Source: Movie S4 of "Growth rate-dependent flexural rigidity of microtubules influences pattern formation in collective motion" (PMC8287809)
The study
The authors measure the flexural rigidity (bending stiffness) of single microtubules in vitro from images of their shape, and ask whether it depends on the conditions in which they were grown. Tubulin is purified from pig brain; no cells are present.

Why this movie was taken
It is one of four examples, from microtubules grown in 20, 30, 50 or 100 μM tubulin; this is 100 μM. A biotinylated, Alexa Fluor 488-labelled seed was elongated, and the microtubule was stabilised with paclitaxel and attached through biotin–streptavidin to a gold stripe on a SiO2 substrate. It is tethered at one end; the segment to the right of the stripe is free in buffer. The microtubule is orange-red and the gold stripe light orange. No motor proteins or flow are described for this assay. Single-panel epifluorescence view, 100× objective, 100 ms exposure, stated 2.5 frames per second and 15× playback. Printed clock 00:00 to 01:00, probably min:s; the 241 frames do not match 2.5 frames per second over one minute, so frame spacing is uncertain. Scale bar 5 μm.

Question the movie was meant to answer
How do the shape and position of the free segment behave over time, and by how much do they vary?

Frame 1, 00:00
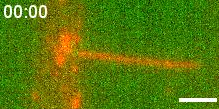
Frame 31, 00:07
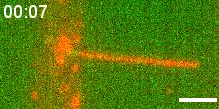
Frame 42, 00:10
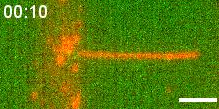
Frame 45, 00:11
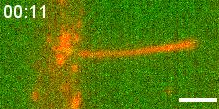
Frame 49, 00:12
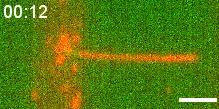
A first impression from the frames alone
Fluctuations grow with distance as if the base, or the lattice itself, has extra compliance. Seen (from my frame-by-frame notes): the variance of lateral position rises as about the 2.1 power of distance from the gold. The whole shaft takes nearly straight shapes at very different angles, for example frames 83 and 158 leaning toward the speck and frames 167 and 172 leaning away from or near level. Established: an ideal bending rod clamped rigidly at the edge gives close to a cubic law. Inference: the simplest cause is about 3 degrees r.m.s. turning of the short seed, or unseen bending inside the gold edge. Two intrinsic causes deserve equal testing. One is sliding between protofilaments (shear compliance). The other is the proposed switching of a taxol lattice between curved states, which can look like a hinge at the base. The cause decides whether a stiffness from tip spread describes the lattice or its attachment.

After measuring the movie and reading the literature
One microtubule swings about a soft base
In one of four movies, the tethered microtubule swings more like a stiff rod on a soft base than like a rod held rigidly at the gold edge; why the base is soft was not tested.

What the movie cannot settle comes first. There is one filament per condition, no firmer anchor for comparison, and no fit that included exposure blur, so the cause of the soft base is untested.

What is seen is clear in 1 of 4 movies. The free segment in Movie S4 is a taxol-stabilised microtubule about 15 um long, held by a short green seed on gold. Its sideways variance grows as about the square of distance, not the cube. After removal of a slow stage drift the exponent is 1.90-2.09 for origins near the gold edge, and the shaft already has 3 degrees of angular spread in its first 3 um. Rods simulated with a rigid clamp at the edge or 1 um inside do not give this.

Two readings remain. In the first, the rod bends about a soft point. A hinge with free position landed on x=78.0 px, where the seed ends and the red extension starts, and it won in 6 of 6 held-out stretches. In the second, the rod is held rigidly only 2 um or more inside the gold. Measured from the seed's inner end the exponent is 2.98, and the held-out margin is only 3.4-22 units. Simulations of neither case reproduce all the numbers: the data's base-to-tip variance ratio, 0.28, lies between them. The higher modes also have slow correlation that no model explains.

The reader's simplest cause was turning of the seed. Turning by the full shaft angle is disfavoured by the green channel, where an injected turn was detected. Partial turning is not excluded, and the measured slope is oddly negative. Shear between protofilaments fitted to zero. Switching between curved lattice states was checked only by a single-peaked base angle and a crude curvature term, which did improve the fit, so it stays open as a contributor.

The other movies do not show an effect of this size. S1 and S2 nevertheless accept smaller hinges, about 1 and 1.5 degrees, and S3 cannot be used.

For stiffness, a rigid edge clamp gives about 600 um persistence length, close to the paper's mean for 100 uM. Allowing base jitter alone gives 1530 um, a hinge 3600 um, and tangent differences 2300 um. The estimate therefore depends strongly on how the base is treated, in this filament. This does not refute the paper's growth-rate trend.

The passages and figures examined do not mention base compliance; the image of Fig S2 was not seen. Soft bases are already modelled for cilia, so this is a new case of a known kind.

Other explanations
1. Clamp 2-2.5 um inside the edge, near or beyond the seed's inner end: exponent 1.93-2.14 in simulation and 2.98 when measured from x=66. Against: loses in 6 of 6 held-out blocks, though by only 3.4-22 units and with blur unmodelled; simulated base angle 2.08-2.63 deg is below 3.07. The seed motion it predicts was not calculated. About 25%.
2. Whole seed turning by the full shaft angle (the reader's first choice): shaft groups differ by 0.124 rad; seed slope -0.077 +/- 0.029, first half 0.003 +/- 0.037; injected full rotation changed the reading by +0.111, half by +0.055. Full turning is disfavoured. Half turning is not excluded by the first half alone. The negative slope is 2.7 SE from zero and unexplained, so the channel has unmodelled error or fixed material. About 5%.
3. Protofilament shear: fitted to zero in every shear model. About 2%.
4. Polymorphic taxol lattice: base angle single-peaked, but only a random-curvature proxy was fitted, and it gained 23 units here and 49 in S2. Not excluded as a contributor; as sole cause about 8%.
5. Drift, noise, blur: drift is real and part of the base displacement; exponent and base angle survive correction, and blur does not lower the exponent of an edge clamp.

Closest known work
Nearest opened: PMC7105448 (passages), primary cilia as cantilevers whose fixed end is neither free, clamped nor hinged, with a rotatory spring at the base. Same: base compliance alters apparent cantilever stiffness. Differs: cell organelle in an optical trap. Left as new: one single-filament example on a biotin-streptavidin stripe with the pivot located at the seed end.
PMC3989245 (opened at passages): persistence length from tangent correlation as well as modes; no anchor treatment found.
Abstracts only: PMC5845057, protofilament sliding and length-dependent bending, not needed by these fits; PMC8713758, lattice defects when stabilising agents differ between seed and extension, a lead for a weak junction, no mechanics seen.
Polymorphic taxol lattice papers were searched for and not retrieved, and the search covers open papers only.

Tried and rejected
Exponents without drift correction. Base versus shaft correlation as a test (no contrast with S1, S2). First tracker on S3 (29% missing), replaced in a check. Clamped-mode analysis: apparent persistence length rises with mode number, but simulated rigid clamps do the same under blur. Shear term: zero. Uniform-curvature term: gain not interpretable without a blur model. Equal-margin claim that S1 and S3 have no hinge: withdrawn, since S1 gains from a small one and S3 is unusable.

